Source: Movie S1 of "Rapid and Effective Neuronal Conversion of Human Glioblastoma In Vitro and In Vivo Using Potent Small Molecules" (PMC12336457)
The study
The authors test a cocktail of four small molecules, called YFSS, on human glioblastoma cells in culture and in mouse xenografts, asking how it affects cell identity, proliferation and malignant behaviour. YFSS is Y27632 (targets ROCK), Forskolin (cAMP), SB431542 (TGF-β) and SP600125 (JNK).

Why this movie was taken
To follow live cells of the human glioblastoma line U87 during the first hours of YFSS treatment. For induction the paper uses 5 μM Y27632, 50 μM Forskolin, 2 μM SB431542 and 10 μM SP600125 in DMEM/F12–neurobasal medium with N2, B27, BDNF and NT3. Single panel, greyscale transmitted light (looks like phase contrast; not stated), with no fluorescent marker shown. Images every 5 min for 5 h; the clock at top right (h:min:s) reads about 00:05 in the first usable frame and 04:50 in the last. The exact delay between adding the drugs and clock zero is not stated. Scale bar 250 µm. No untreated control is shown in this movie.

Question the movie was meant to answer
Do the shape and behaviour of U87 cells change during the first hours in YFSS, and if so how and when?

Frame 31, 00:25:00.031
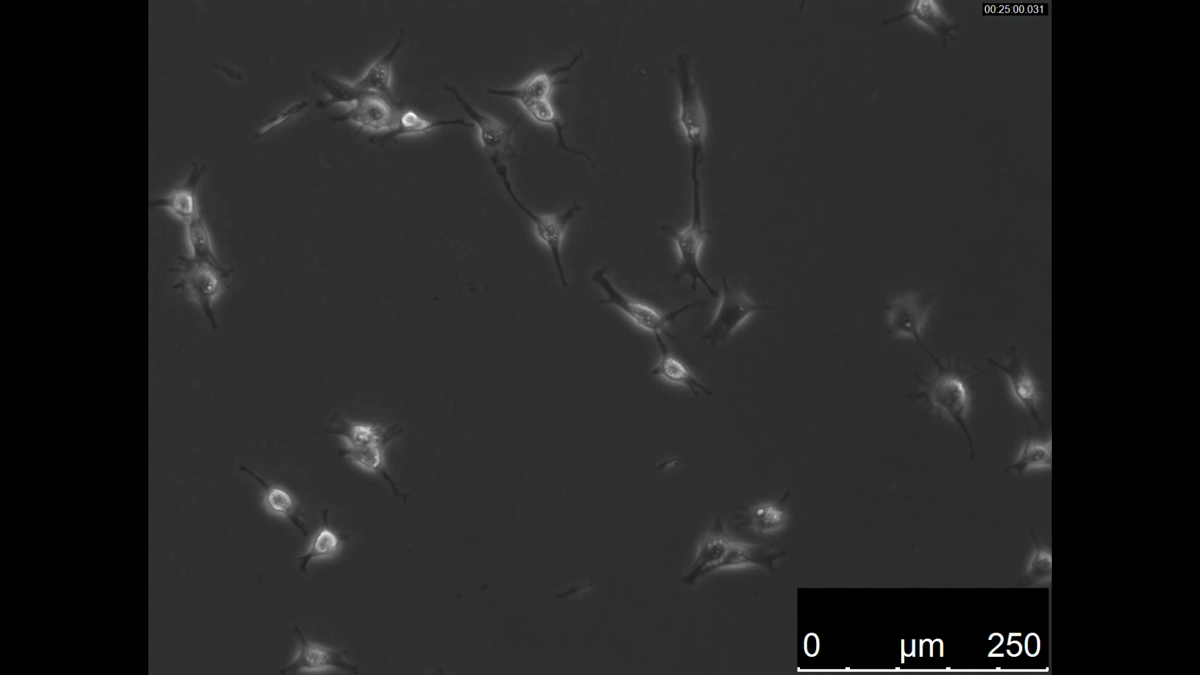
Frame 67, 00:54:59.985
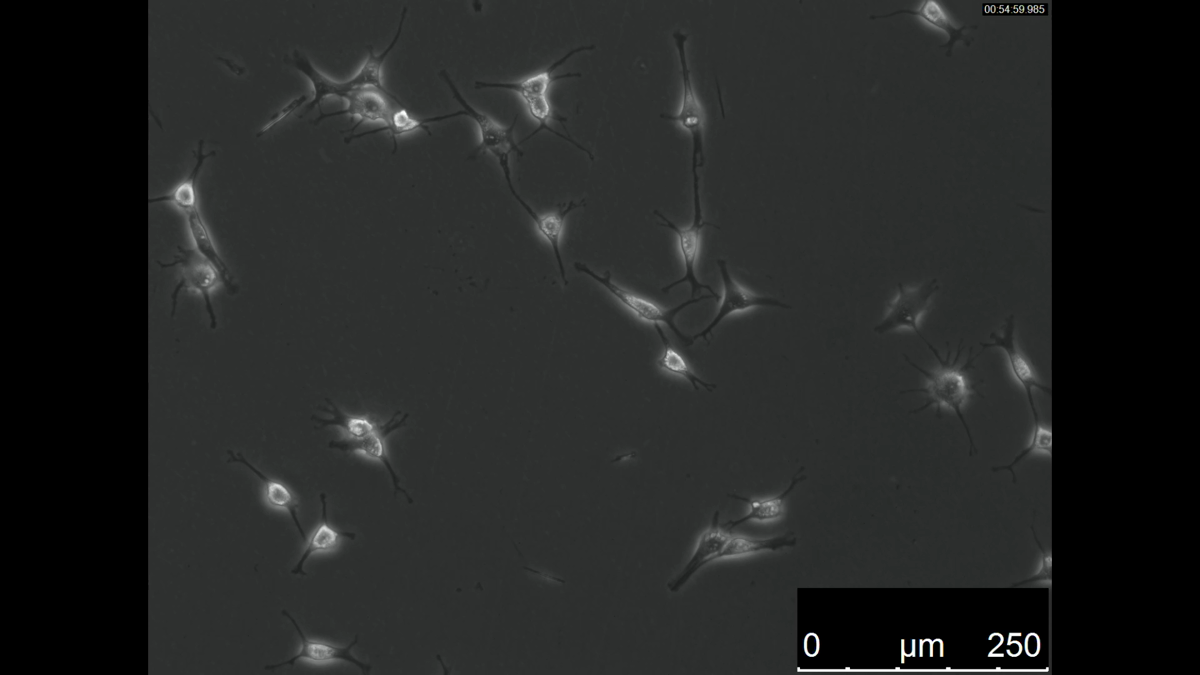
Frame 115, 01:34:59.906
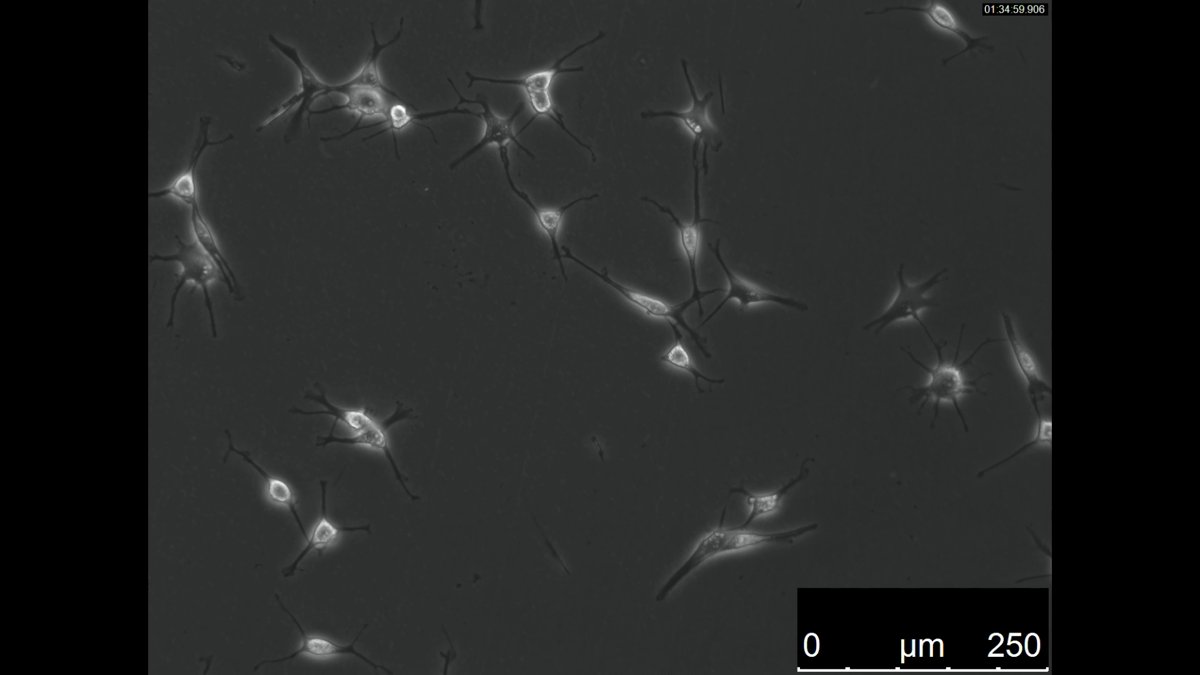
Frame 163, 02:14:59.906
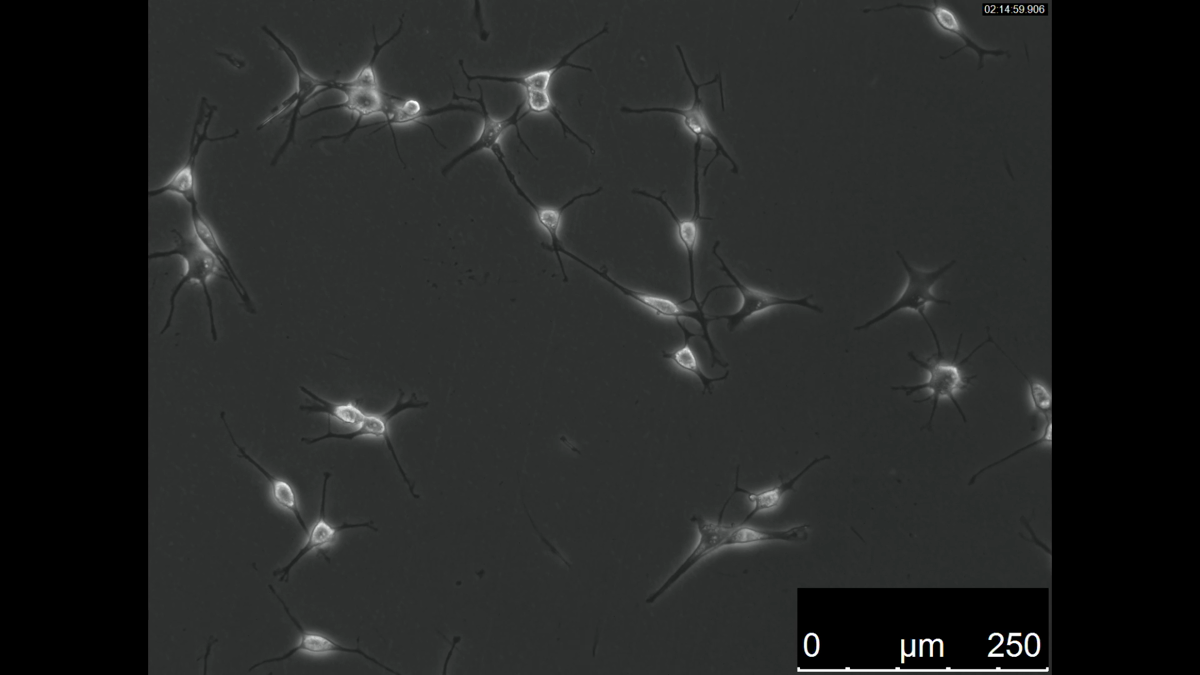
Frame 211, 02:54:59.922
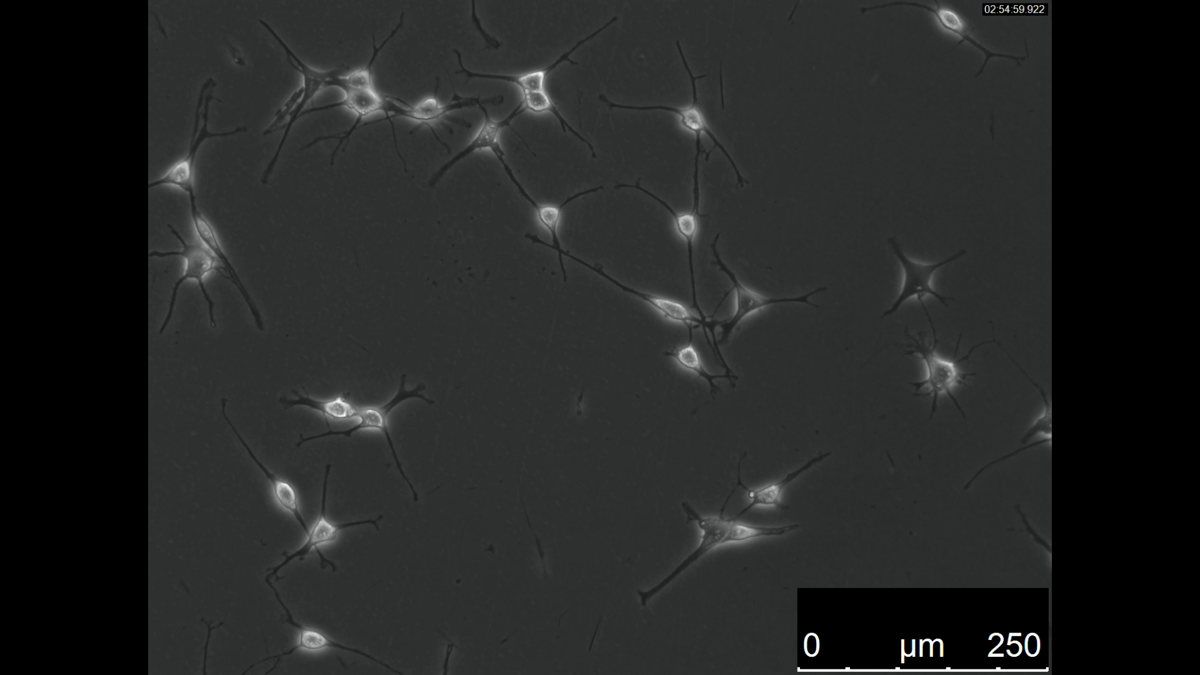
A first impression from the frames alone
A side stub on the elongating process seems to stay put while tip and body move apart. From about 2:25 to the end, a small stub or swelling on the shaft appears at nearly the same place relative to substrate debris. It lies near where the tip was early in the movie. The tip advances beyond it while the body backs away on the other side. If the stub is one persistent structure, the shaft is locally anchored, and elongation combines tip growth with separate body translocation rather than uniform stretch or towing of the whole process. The summary left these mechanisms unresolved, and this stub acts as a natural reference mark.

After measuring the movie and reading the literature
Growing process: near-still shaft, receding cell body
In one drug-treated brain-tumour cell, a small hook on a growing arm crept only slightly for four hours while the arm's tip advanced one way and the cell body moved the other; a second arm also had a still shaft, but grew almost only at its tip.

Three limits come first. There is no untreated movie, so nothing here shows that the drugs cause the behaviour. There is no adhesion marker, so 'locally anchored' is untested. And the full two-ended pattern was seen in one cell.

The stub is real and is one structure. It starts as a side projection near clock 0:35, becomes a hook, flattens to a loop, and is present in every 5-min image to the end. Substrate marks stay within about 1 µm after drift correction, so its 14 µm tipward creep is genuine, and it is not debris. Meanwhile the tip goes 81 µm outward and the soma 52 µm the opposite way.

The proposed refutation test is only partly decisive. If the visible process stretched uniformly, the stub should have ended about 60 µm nearer the body; that is rejected. But the stub lies about half-way between tip and soma centroid, where whole-cell stretch also predicts near-stillness, within 6-9 µm. I therefore looked for other marks. In cell 1 a spur near the base ended 7.5 µm tipward of the stretch prediction. A faint knot was usable only from about 2:25 to 3:35; over that time the stub-to-knot gap changed about 10% while the cell lengthened nearly 40%. Its apparent stillness to the end was a tracker artefact and I withdraw it.

A second process gives a cleaner test, because its marks are not mid-way. Its tip advanced 41 µm, yet a spur did not move and a knot moved 3 µm; their gap did not grow while tip-to-soma distance rose 58%. Uniform stretch puts the spur 30 µm from where it is (the spur is faint late). But that soma ended only 2-5 µm from where it began, so this process grew mainly at its tip.

The count is thus 2 of 2 measurable free processes with a near-still shaft mark, and 1 of 2 with substantial body departure. Three other sites could not be used, including one I first counted in favour. Calcium movies S2 and S3 cannot test this.

The source paper's text, Figures 1 and 3 and supplement text do not report it; Fig. S1C could not be opened. The nearest paper opened, PMC3823856, already describes axon shaft marks that are slow near the soma and advance near the growth cone. What remains new is one glioblastoma cell in which the body also leaves, contributing about 40% of the length: a modest case of known mechanics.

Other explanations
1. Uniform stretch of the visible process, base to tip (<3%, cell 1): predicts stub at 179, observed 118.5. 
2. Uniform stretch between tip and soma centroid (about 10%, cell 1): predicts 112-128, within 6-9 µm, so the stub alone cannot exclude it. Against: late spur predicted 189, observed 181.5; faint knot about 5 µm off; and in cell B the spur is predicted near 35 but seen at 65.5. 
3. Non-uniform stretch, greater near the ends (about 15%): not distinguished from new assembly; needs photo-marked microtubules. 
4. Towing of the whole process (<3%): the stub follows neither end. 
5. Several transient stubs (<3%): continuous at 5-min sampling. 
6. Debris (about 3%): it moves 14 µm relative to debris, reshapes, and arises from a cell projection. 
7. Drift: excluded by substrate marks. 
8. Held by contact with the crossing neighbour process rather than substrate (about 10% as cause of the hold in cell 1): crossing begins about 1:40; the stub was already slow. Cell B's marks were still without such a crossing seen.

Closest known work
Nearest: PMC3823856 (passages read): axons marked by docked mitochondria, and in earlier work branch points and beads; slow or stationary near the soma, faster near the growth cone. Same marker logic and slow tipward creep. Differs: neurons, and the soma is the fixed end. 
PMC5544698 (passages read): distal bulk forward movement, stationary proximal array; soma not receding. 
PMC11142150 (passages read): model linking outgrowth and migration through adhesion; soma fixed or following. 
PMC3522601 (passages read): Schwann cells; Y-27632 gradient extends the leading process but reduces soma movement. 
PMC10879881, PMC5697826 (passages read): forskolin conversion of fibroblasts and glioma; shape reported, no shaft kinematics found. 
PMC7589331 (abstract opening only). 
Left as new: one U87 cell whose process lengthens as tip and soma leave a slow shaft in opposite directions.

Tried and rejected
First registration had the wrong sign; stub tracks and kymographs of checks discarded, corrected in a check, checked in a check. Automatic debris picks included moving objects; replaced. Strip correlation along the shaft unreliable near halos. Shaft angles gave no adhesion test. Knot track to frame 349 withdrawn after a check. My earlier use of cell A's spur as a repeat is withdrawn: its shaft joins two cells and shortens as the soma moves along it past the spur; it shows only that a spur can stay while a soma moves. Branch node of cell C wandered 6-11 px with a static soma. The left cell's process near B grew at the tip but its marks vanished.

